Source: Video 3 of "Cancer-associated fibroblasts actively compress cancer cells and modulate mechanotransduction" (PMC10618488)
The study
The authors study how cancer-associated fibroblasts (CAFs), contractile cells of the tumour stroma, interact mechanically with intestinal cancer cells, using mouse tumours, tumour slices and cocultures on soft gels.

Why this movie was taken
The main cocultures use cancer cells from patient-derived xenografts; this one uses N/p53 mouse cancer cells (intestinal tumour cells with activated Notch1 and p53 deleted) with CAFs. In the general coculture protocol, cancer cells are patterned as circular clusters of 150 µm radius on flat, collagen I-coated 11 kPa polyacrylamide gels and CAFs are added around them; these details, and the source of the CAFs, are not stated for this movie. Left: phase contrast, all cells. Right: the same field in fluorescence, showing only the cancer cells by membrane GFP (mGFP); CAFs are not labelled. No drug treatment is mentioned. Clock in hh:mm, 00:00 to 44:30, apparently one image every 30 min; what time zero marks is not stated. Scale bar 100 µm.

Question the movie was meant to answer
How do the cancer cell cluster and the CAFs around it change in shape, size and arrangement over about two days?

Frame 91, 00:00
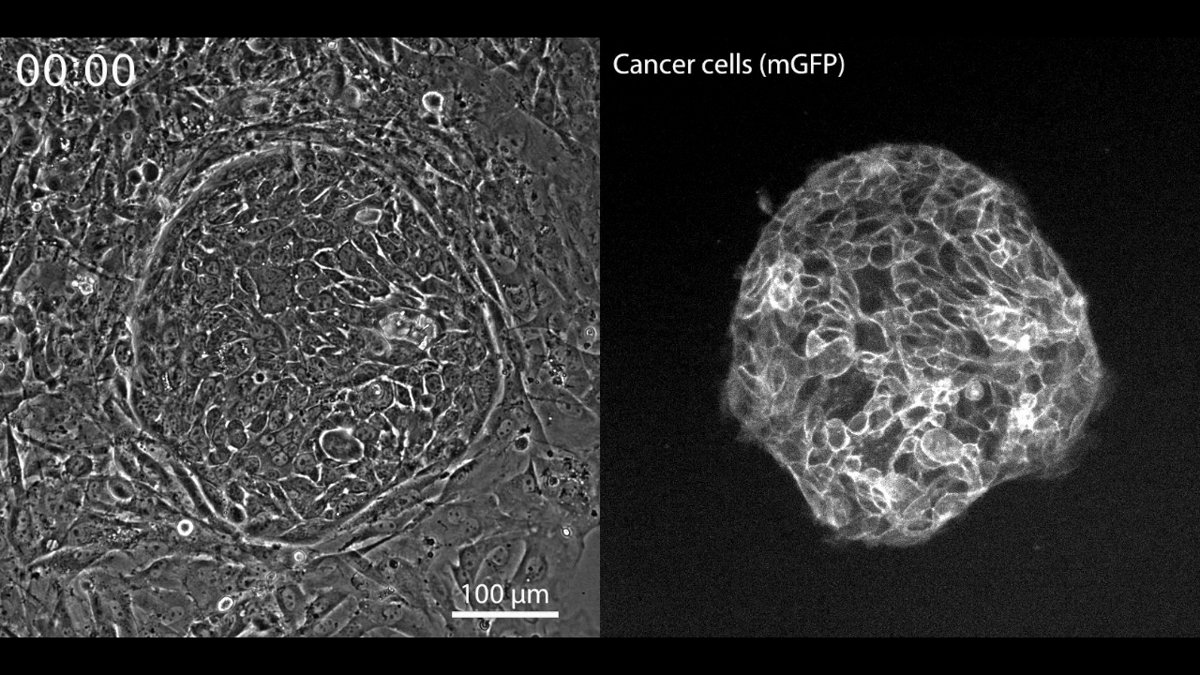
The coculture pits a sheet of intestinal cancer cells (Notch1-activated, p53-null) against the stromal cells that would surround it in a tumour. The cancer cells are epithelial: they hold together through cell-cell junctions, grip the substrate and proliferate. CAFs are spindle-shaped and contractile; in other systems their actomyosin stress fibres pull on matrix and neighbours, and CAFs aligned around a curved boundary can act together like a purse string. The experiment asks whether the CAFs merely border the cluster or reshape it, and how the cancer cells respond.

At the start, the CAFs already encircle the cancer cells: in phase contrast, elongated cells lie tangentially along the border in a nearly continuous band, while those farther out are more spread and less ordered. Within it, mGFP outlines a cohesive, broad cluster roughly 350 µm across, with many individually resolvable cells, suggesting a still fairly flat layer. Brighter knots of small, packed cells may be local piling. The dim patches contain cells in phase contrast, so they are probably weakly labelled or out-of-focus cells, not holes. The border is smooth, and straight or slightly indented along the lower flanks where CAF bundles run, consistent with tension in the ring, though one frame cannot show force.

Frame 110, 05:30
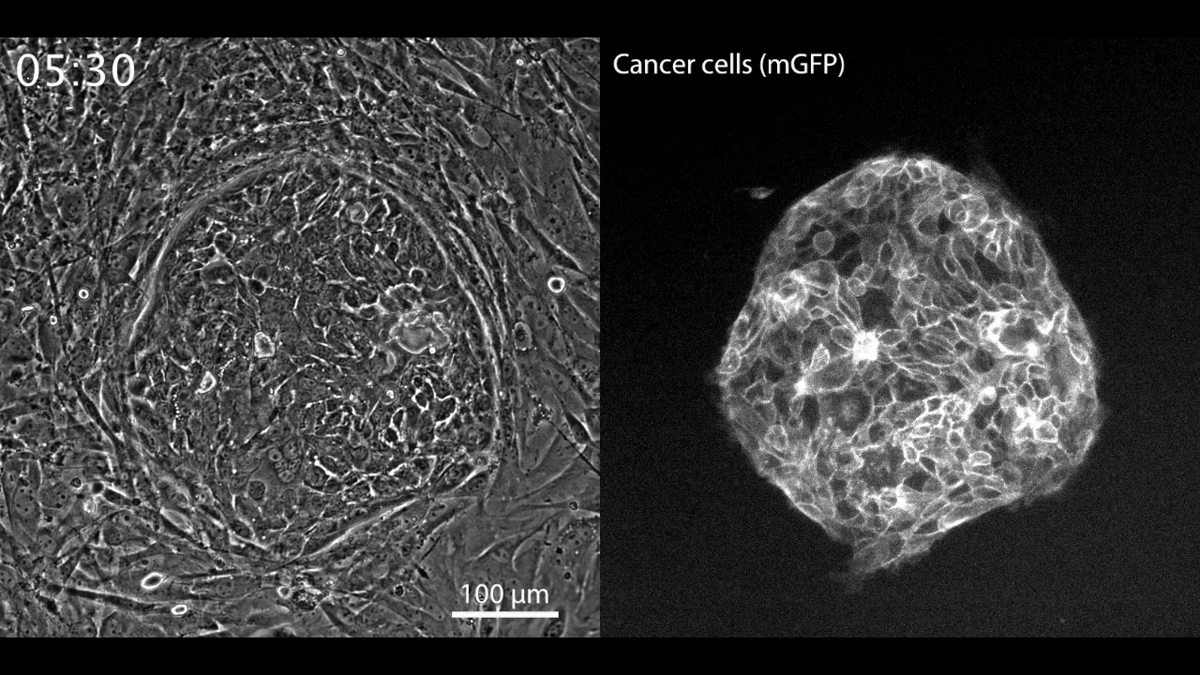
The ring has not yet shrunk the cluster: it stays about 360 µm wide, although its lower edge changes from indented to a small protruding tip, probably where the CAF band yields or cancer cells push through. CAFs stay tangential, their bundles somewhat more continuous on the flanks, so any tension is so far roughly balanced by the sheet's adhesion and pressure.

The sheet itself is active. A very large rounded cell near the lower side splits into several smaller rounded cells by 01:30, with a branched cleft between them in phase contrast, so probably a multipolar division, which p53 loss would tolerate, though blebbing during death is possible. Between 03:30 and 04:30 central cells pull in abruptly: an mGFP-poor oval at 04:00 becomes a bright, hollow mGFP rosette, which fills by 05:00 with neighbours stretched radially toward it; a smaller one forms nearby. Both coincide with new refractile bodies in phase contrast, suggesting local contraction, probably as neighbours expel a cell or close a small gap. In other epithelia, neighbours extrude dying cells with an actomyosin purse string (PMC7810754), but actomyosin is unlabelled here.

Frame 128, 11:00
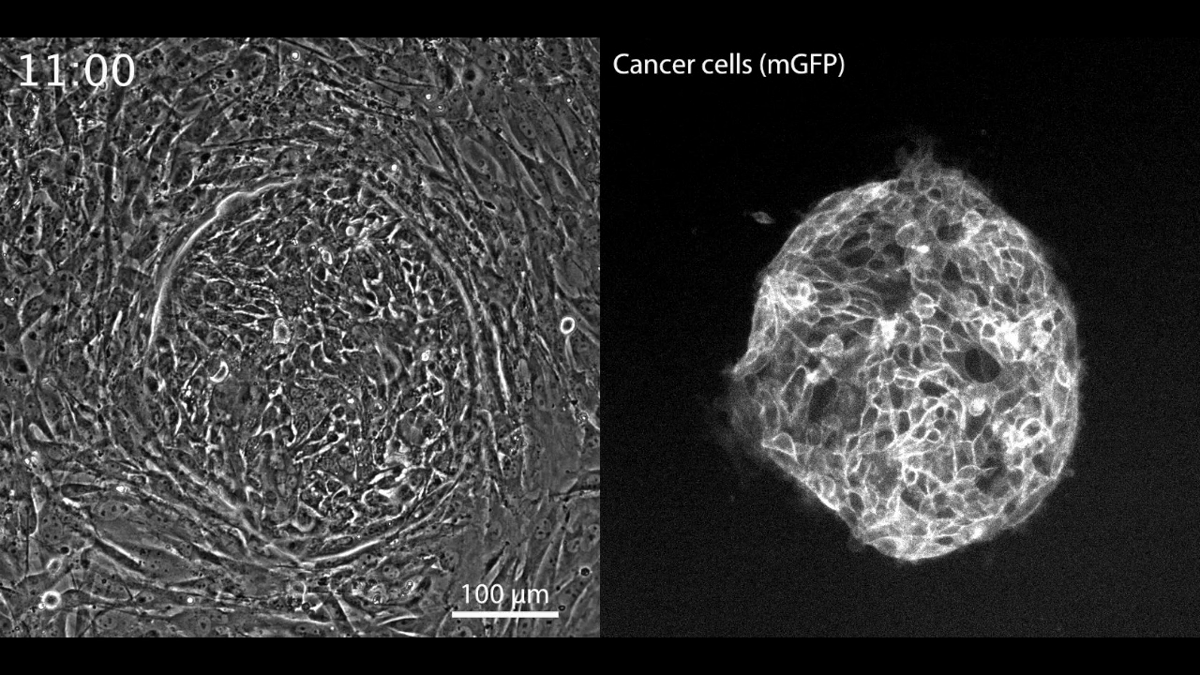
The balance is beginning to tip toward compaction: the cluster shrinks modestly, from about 360 to 310–325 µm across, and becomes rounder. Most of the rounding comes as the lower tip retracts by about 07:30 and the adjoining straight flank gradually bulges into a smooth convex arc. CAFs now run in more concentric bands, and a brighter phase edge at the upper left suggests a thicker, steeper border. This fits a ring sharing tension around its circumference, though contraction of the cancer sheet itself could contribute.

Confinement is uneven: faint mGFP fringes spread past the border at the top and left, probably thin cancer-cell protrusions reaching among the CAFs, while the lower-left flank stays straight.

Inside, the central rosette is smaller by 11:00 but persists, as does its refractile body, so the site has contracted without resolving. To its right, a rounded, mGFP-poor area enlarges. Thin membrane lines cross it and a smooth rim surrounds it in phase contrast, which favours a covered, perhaps fluid-filled cavity or weakly labelled cells over an open hole.

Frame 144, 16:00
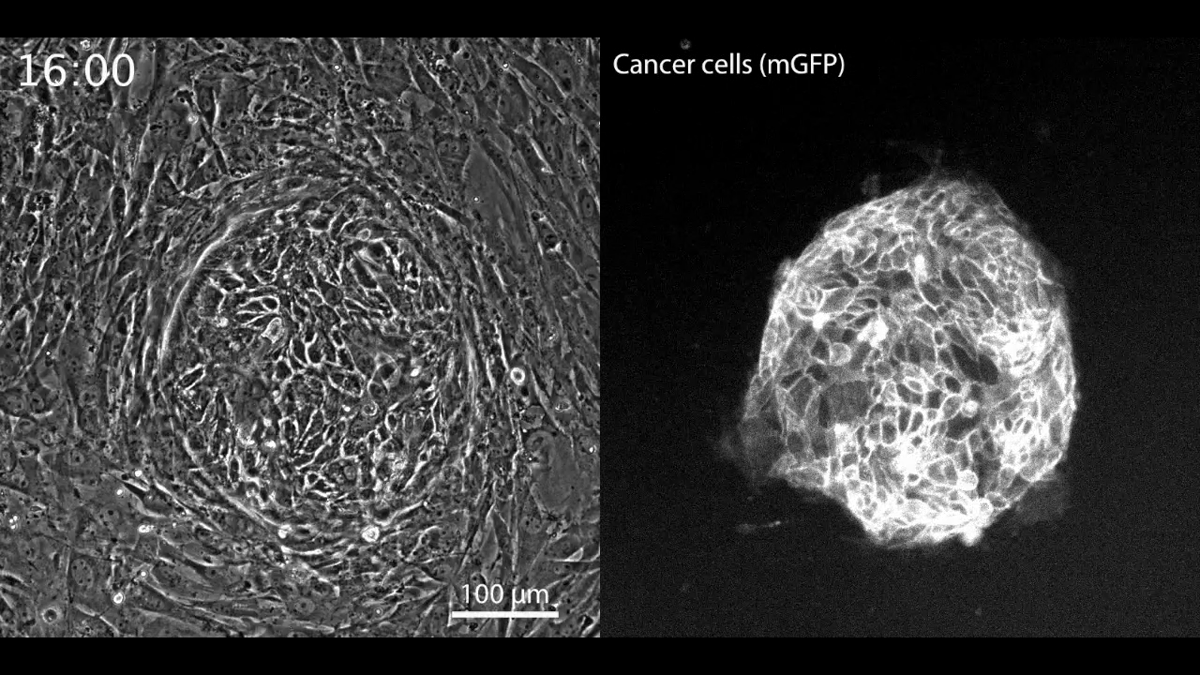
The cluster keeps compacting slowly, now more along its length than its width: its footprint falls by about a tenth and its long axis from about 370 to 345 µm, while its width stays near 310–320 µm. The cancer cells seem to respond by crowding and probably piling up. mGFP intensifies, most strongly at the lower pole and right side, where individual outlines blur into dense overlapping membranes. More membrane through the depth would explain this, although higher mGFP expression or a focus change could contribute. The CAFs form a broader concentric band, consistent with circumferential squeezing.

Strain inside is uneven. The mGFP-poor area right of centre changes from rounded to a narrow oblique ellipse, as though neighbours compress or shear it. In the lower centre, cells converge from about 12:30 into a new bright focus that persists. The central rosette remains through 15:00 and is only smaller at 16:00.

The border still leaks faint lobes on both lower flanks, while an isolated mGFP-positive cell at the upper left reaches the cluster edge by 15:00, by migrating or being carried by CAFs.

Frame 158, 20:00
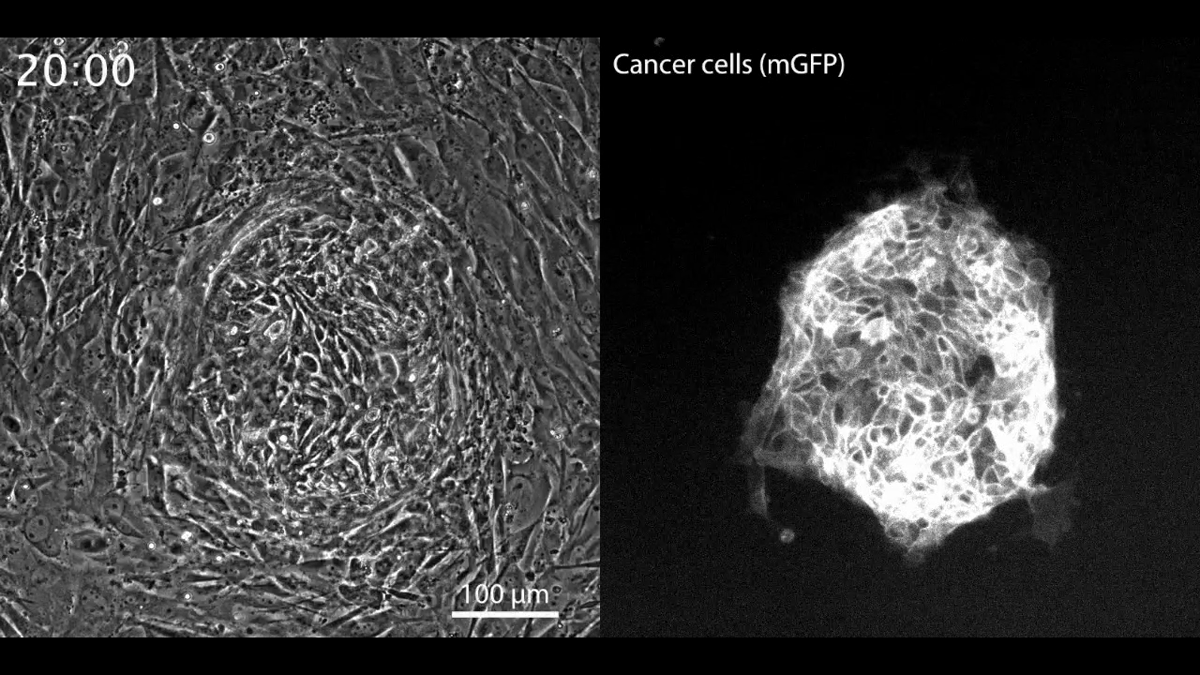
Compaction speeds up without a sudden jump: the footprint now falls by nearly 3,000 µm² per hour, against about 1,700 before, and the cluster narrows to about 275–280 µm with less shortening along its long axis. Crowding spreads with it. mGFP intensifies along the right side, lower pole and upper-left rim, and cell outlines become smaller and overlap, as expected if the sheet thickens, although bright areas saturate.

The CAF ring and the cancer-cell edge also begin to part. By 20:00 a streaky band of aligned, spindle-shaped texture lies over the mGFP-positive upper-left rim, with its bright inner edge inside the cluster outline. The ring is therefore probably sliding over the outer cancer cells instead of only pushing them ahead of it, though a thin cancer-cell margin around a thicker centre could look similar. The right and lower flanks straighten and meet at a blunt lower tip, so tension is probably concentrated in discrete bundles. At weaker spots, faint fringes extend at the top and a thin tail trails from the lower-left lobe.

Inside, the mGFP-poor ellipse shortens into a small, compact patch as its neighbours close in. A bright rounded cell at the lower edge detaches by 16:30, lingers outside, and is gone by 20:00, probably shed and floated off.

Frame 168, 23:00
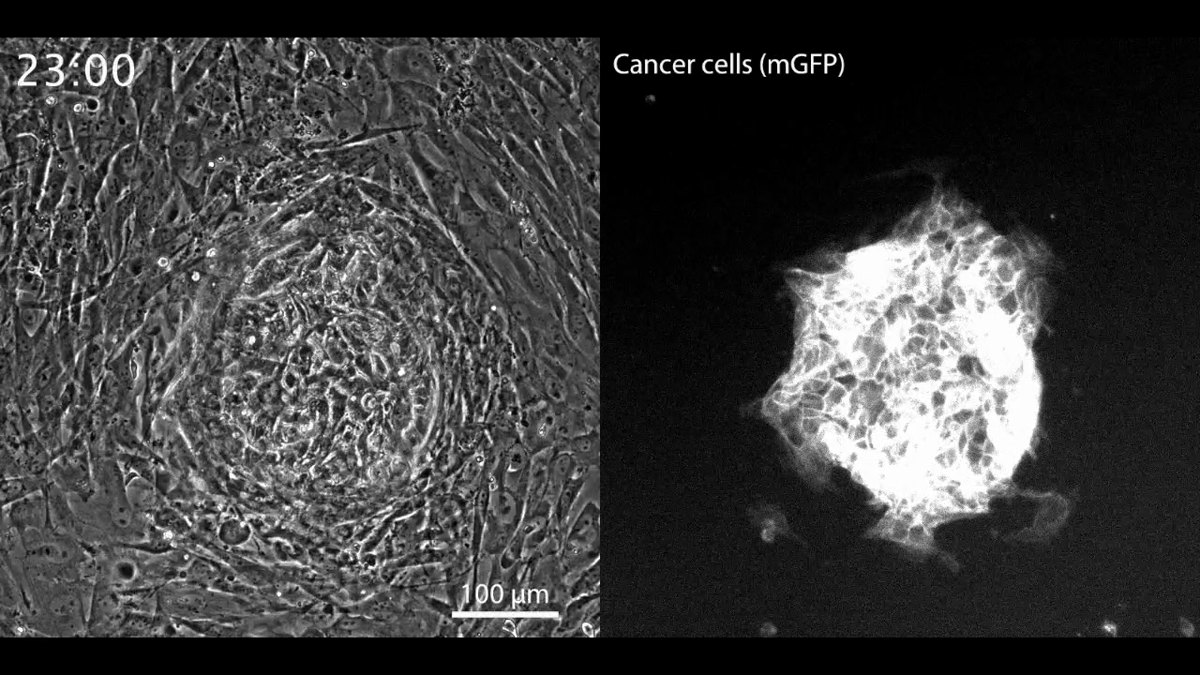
The cluster's outline and the region enclosed by the CAF ring now separate clearly. The outline narrows only from about 275–280 to 260 µm, but in phase contrast sharply textured, refractile cells fill just the inner 70% of the mGFP area, while aligned streaks cover the outer cancer cells at the upper left and top. The ring is probably closing over the cluster's margin. In the study's labelled cocultures of tumour-derived cells, CAFs close on top of the cancer cells in this way; here CAFs are unlabelled, so overlap is inferred.

At the border, cancer cells at a few points stay anchored or are pulled outward. Corners sharpen at the upper left, left side and top, and the left flank between two corners turns concave. Such arcs fit tension in the CAF bundles curving past them, although contraction of the cancer sheet between adhesive anchors could look the same. The retreating edge also leaves cells behind: the lower-left tail separates by about 21:30, and the lower-right lobe is held by only a thin bridge at 23:00. A fine strand extends from the top among the CAFs.

Inside, mGFP saturation now covers the upper-left rim and swallows the central rosette, and cells between the dense regions look smaller, consistent with crowding and thickening. The mGFP-poor patch persists.

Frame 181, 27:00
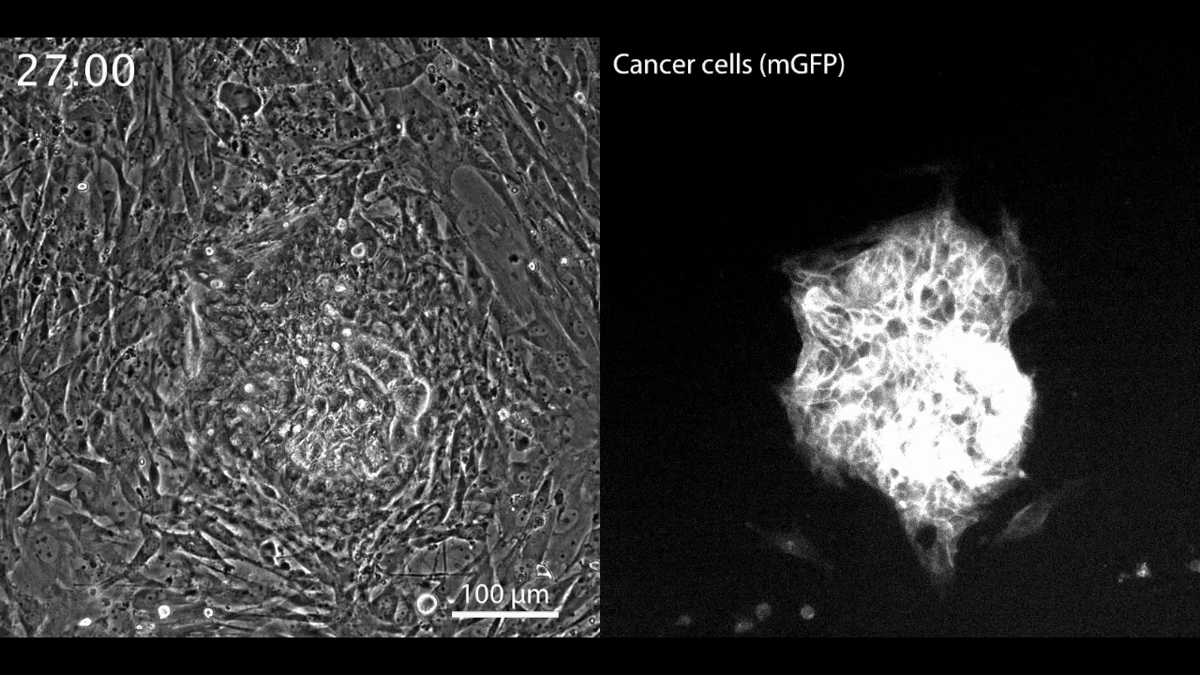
The cancer cells gather into a dense mound at the lower right as the refractile region retreats across the cluster, from about 70% of its mGFP area at 23:00 to 50% at 27:00. A bright, jagged phase edge along the mound's right side steepens and moves inward from the outline, and mGFP there saturates into one mass. Outside the mound, mGFP still outlines cells although phase contrast shows only soft, grainy texture, so these cells probably lie in a thinner layer, perhaps beneath CAFs that have closed over them. Upper-sheet outlines become resolvable again as mGFP dims from about 26:00, but the background falls too, so part of the dimming is imaging.

Total width falls to about 240 µm. A concave waist forms on the right flank above the mound, fitting a CAF bundle cinching there or the mound pulling inward, while CAFs above the cluster lose much of their tangential alignment.

Anchors fail individually. The left corner retracts between 25:00 and 25:30 as nearby cells stretch into parallel strands, and the lower-right bridge breaks by 26:30, leaving a spindle-shaped cell outside. The lower tip is drawn into a tail around an mGFP-negative gap. The mGFP-poor patch shrinks and disappears into the mound by 26:30, either closed or covered.

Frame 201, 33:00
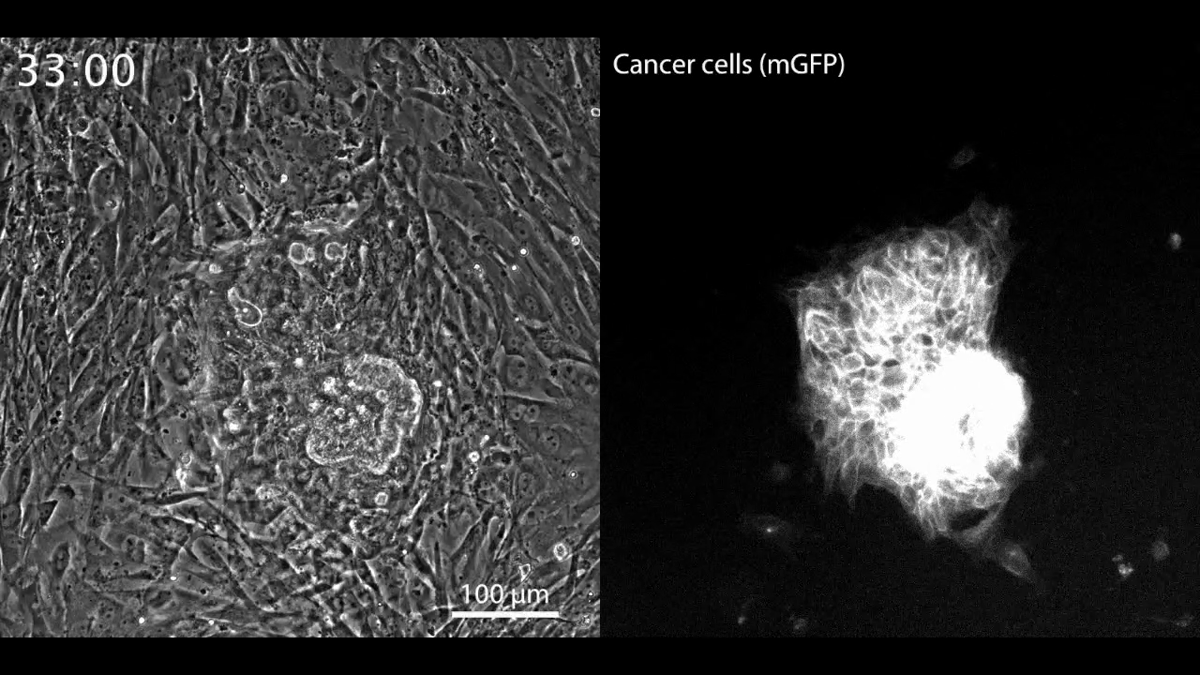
The cancer cells complete the split into two states: a compact, probably three-dimensional mound and a thinner sheet still attached beside it. The dense cells at the lower right consolidate, mostly by 29:00, into a rounded mGFP-saturated mass about 120 µm wide, and its refractile phase edge then extends almost all the way round, so the mound rises steeply. This fits a CAF ring closing around its base and squeezing it up as a bud, as the study's labelled cocultures show. Contraction of the cancer cells themselves, as in tissue dewetting, could contribute. Small refractile bodies collect on and beside the mound, probably extruded or dying cells.

The outline nearly stops shrinking from about 29:00, at about 50,000 µm² and 225 µm wide, so the mound now rounds up inside an almost fixed footprint. In the sheet, large rounded cells appear on the left at 29:00–31:00, perhaps mitotic, then give way to smaller, elongated outlines. Smooth-rimmed compartments about 20 µm across are visible near the upper left by 29:00 and along the top by 33:00. The waist persists, and the upper-right corner is drawn outward.

The lower tail shortens, its gap flattening into a slit under an arched strand. The stranded cell moves up against it by 33:00, so separation may be reversible.

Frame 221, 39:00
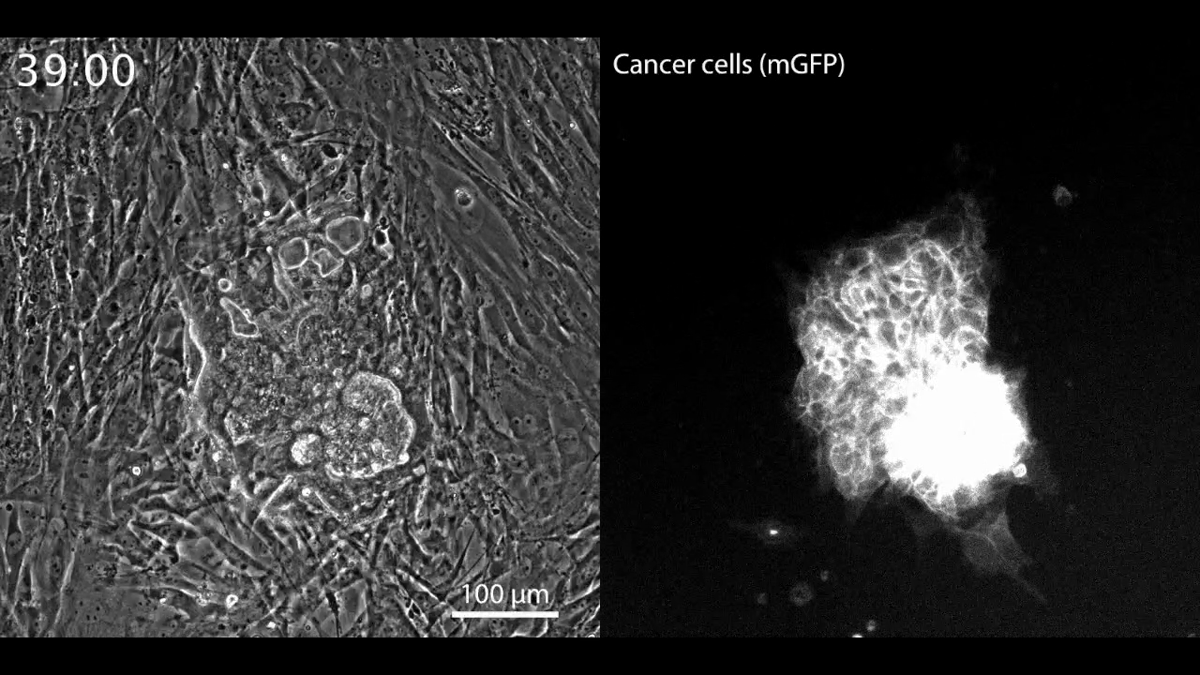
The cancer cells keep an almost fixed outline and remodel within it: the footprint stays near 50,000 µm², the width near 225 µm and the saturated mound near 120 µm. From about 37:00 the mound's phase edge becomes more deeply lobed, with a small rounded lobe on its left by 38:00, perhaps because a cohesive aggregate is reshaping as it minimises contact with its surroundings.

The adjoining sheet is no longer simply thin. Its left border regains a sharp phase ridge from about 35:00, and by 38:00–39:00 the pointed fringes at its lower left give way to rounded outlines, so the margin is probably thickening against the CAFs. These flank it in long parallel files, while CAFs above and below no longer lie tangential to it, so little of a closed outer ring remains. Near the top, the smooth-bordered compartments enlarge from about 20 µm at 33:00 to 30–35 µm, and rounded mGFP outlines appear there; these may be fluid-filled lumens, which intestinal epithelia can form by secretion, or swollen cells.

The tail's slit closes by 35:00. The stranded cell connects to the cluster through a faint spread lamella, supporting reattachment.

